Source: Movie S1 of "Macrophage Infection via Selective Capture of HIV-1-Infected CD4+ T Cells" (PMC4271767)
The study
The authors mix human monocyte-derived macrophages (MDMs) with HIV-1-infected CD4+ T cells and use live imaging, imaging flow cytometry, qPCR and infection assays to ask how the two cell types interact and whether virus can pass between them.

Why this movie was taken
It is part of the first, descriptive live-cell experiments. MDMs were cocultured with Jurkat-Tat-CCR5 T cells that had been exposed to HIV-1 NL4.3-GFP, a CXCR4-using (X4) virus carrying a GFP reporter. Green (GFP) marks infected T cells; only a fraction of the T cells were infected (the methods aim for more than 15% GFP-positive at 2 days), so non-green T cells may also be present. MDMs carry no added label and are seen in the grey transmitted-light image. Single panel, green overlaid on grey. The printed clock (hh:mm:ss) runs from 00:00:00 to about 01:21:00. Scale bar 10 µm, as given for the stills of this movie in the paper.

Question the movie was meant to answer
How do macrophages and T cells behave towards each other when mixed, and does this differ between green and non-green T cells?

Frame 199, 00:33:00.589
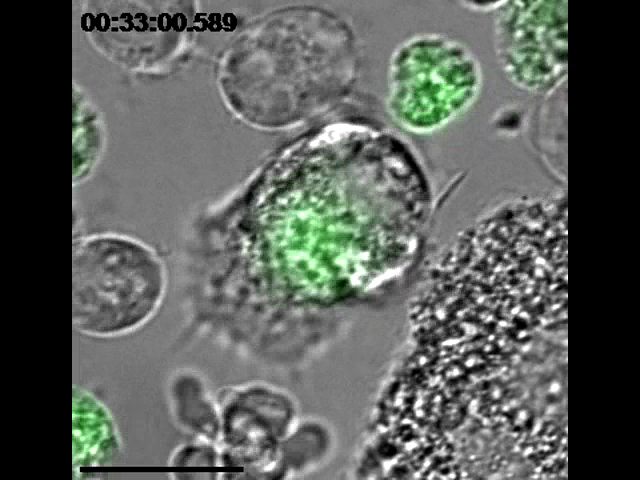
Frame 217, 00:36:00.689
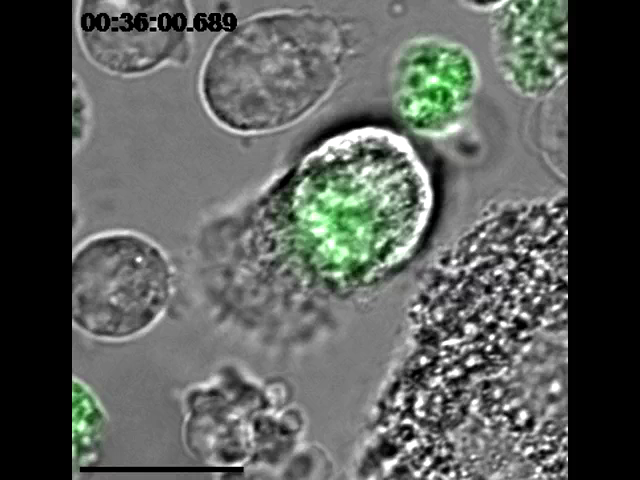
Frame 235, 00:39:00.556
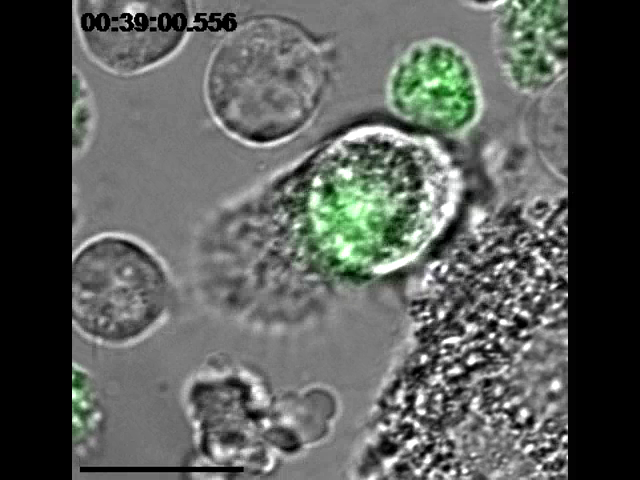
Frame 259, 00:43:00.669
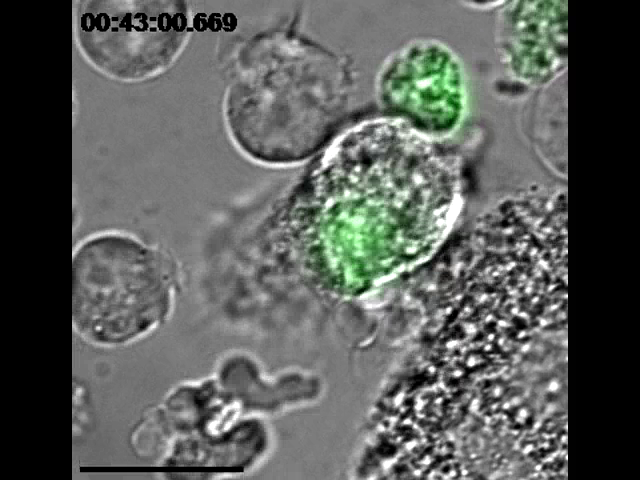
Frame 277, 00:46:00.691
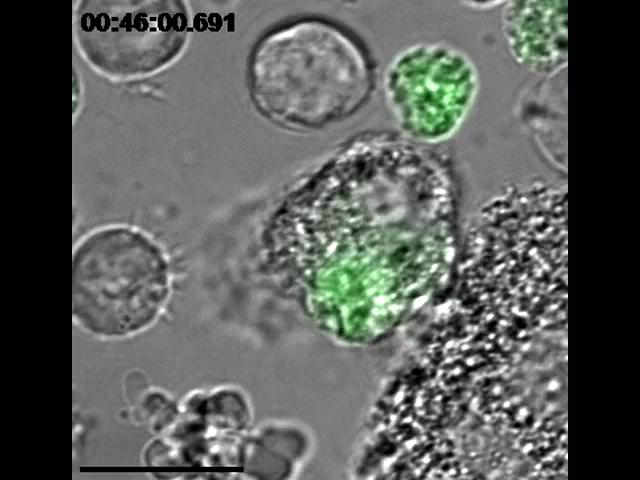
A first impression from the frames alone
Capture resumes only after the macrophage flattens: a possible refractory period. Frames: two infected T cells disappear into the macrophage within about 20 minutes. The third is then pressed on repeatedly (about 35-52 min) while the macrophage is a tall, thick-rimmed dome, and it is released each time. After the macrophage flattens (58-64 min), folds enclose the same cell at 69-74 min. Inference: large meals may use up spare membrane or raise cortical tension, so cups stall until the cell respreads. The target may instead have become more edible, or a new fold may simply have met it at a better angle. The delay is well seen; its cause is open.

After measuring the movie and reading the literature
A macrophage's third infected-cell meal is delayed
A macrophage that had swallowed two infected T cells lay against a third for many minutes before wrapping it, but it had taken its second meal while even more rounded, so this single delay does not show that it needs to flatten and recover between meals.

The first reader asked whether a macrophage that has eaten two infected T cells needs to flatten before it can eat a third. The tests that would decide this, capture per contact across many cells, membrane tension and a death marker on the target, cannot be run on these movies. Everything below rests on one macrophage, one delayed target and three captures.

The sequence is mostly there. The movie has one real image per minute. T cell 1 goes in at about 6 min and T cell 2 at 19 min. T cell 3 lies against the macrophage at about 34-47 and 49-52 min, is free from 53 min, is touched by a veil at 65 min and ringed at 70-71 min. The dome's bright rim peaks at 35-42 min, and the footprint grows from 521 to 760 µm2 between 54 and 62 min. 'Released each time' goes too far: there are two bouts and no visible cup.

The proposed cause fails the one internal test available. T cell 2 was eaten about 12 min after T cell 1, within a minute or two of the smallest footprint measured, 428 µm2. The bout at 49-52 min failed although the dome had mostly fallen. The supplement shows macrophages holding from one to more than eight T cells, so two is not a ceiling. A short pause after two meals is still not excluded.

My leading alternative, that T cell 3 waited for a productive fold, is also unproven. A fold is seen just before capture in 2 of 3 cases. But ruffles beside T cell 3 at 34-43 min did not capture it, and texture around the cell at 41-43 min (0.47-0.53) matches that at capture onset (0.44-0.50). I lowered this reading to about 45%. A change in the target remains open: the paper finds dying infected cells preferred, while T cell 3 keeps its size and smooth outline and its surface is unseen. Apparent contact in one widefield plane is possible too.

Movie S2 has one gap of about 20 min without any dome, its target mostly out of reach. Movie S3 cannot test it.

The paper reports sequential engulfment, and Figure 1A shows the times and the flat shape. Gating of successive targets and refractoriness after meals are published, and fly macrophages keep eating after several corpses. What is left is an anecdote: a real delay of unknown cause.

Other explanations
1) Refractory period from membrane use or tension, ended by spreading (about 18%). For: footprint 521-610 µm2 during the wait, 760 at min 62 before capture. Against: 1 of 1 earlier meal-after-meal test fails it (T cell 2 eaten at 428 µm2, about 12 min after T cell 1); bout at min 49-52 failed with a lowered dome; Fig S1L shows macrophages holding 1 to more than 8 T-cell bodies, so two is no ceiling, and Fig 2A uptake keeps rising to 6 h in the population. Those figures do not exclude a short pause. Tension was not measured.
2) Target became more edible (about 22%). For: infected dying cells are over-represented inside macrophages (Fig 1E, Fig S1M,N); Movie S2's waiting cell turns knobbly at frame 19, before capture. Against: T cell 3 keeps size and smooth outline to min 65. Surface signals are invisible here.
3) Contacts only apparent in projection (about 15%). For: one widefield plane; rim changes with height. Against: T cell 3's border is flattened at min 42-44.
Duplicate frames, splicing or a field-wide refocus do not create the delay.

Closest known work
PMC4271767 (source; opened): same event, sequential uptake; does not analyse the gap.
PMC13117700 (opened, passages; nearest): macrophages given needles in sequence; ongoing engulfment suppresses extension elsewhere, engulfment is one at a time. Same: the state of the macrophage gates the next target. Differs: opsonised needles and a first engulfment still under way.
PMC13111440 (opened, passages): macrophages refractory after antibody-driven meals for 24-48 h, and transient complement-driven exhaustion. Same: reduced uptake after a meal. Differs: population, heavy load, hours to days, linked to receptor loss.
PMC7612538 (opened, passages): fly macrophages that recently ate several corpses stay motile and phagocytic; speaks against an obligatory pause.
Not opened, abstract openings only: PMC13061334 (tension model of cups), PMC5575107 (membrane reservoir), PMC10067447 and PMC6867896 (T cell-macrophage fusion).
Left as new: one roughly 50 min gap with two uncaptured contact bouts in one macrophage; no new mechanism.

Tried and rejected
Automatic footprint segmentation merged neighbours; replaced by hand polygons. Automatic gap distance stuck at its 8 px floor; contact judged by eye. Early green tracks jumped to neighbouring cells (a check before min 20); only a check after min 21 was used. Apparent target shrinkage by fixed GFP threshold was not seen in the grey outline. Claim dropped after the check: 'all three captures follow a protruding edge within minutes'; a fold is resolved in only 2 of 3, and the texture-coverage test did not separate the failed contact at min 41-43 from capture onset. That test is weak: it also counts the macrophage's flank and other neighbours. The earlier study of FcγR hypophagia was not found by search and is known here only through PMC13111440.

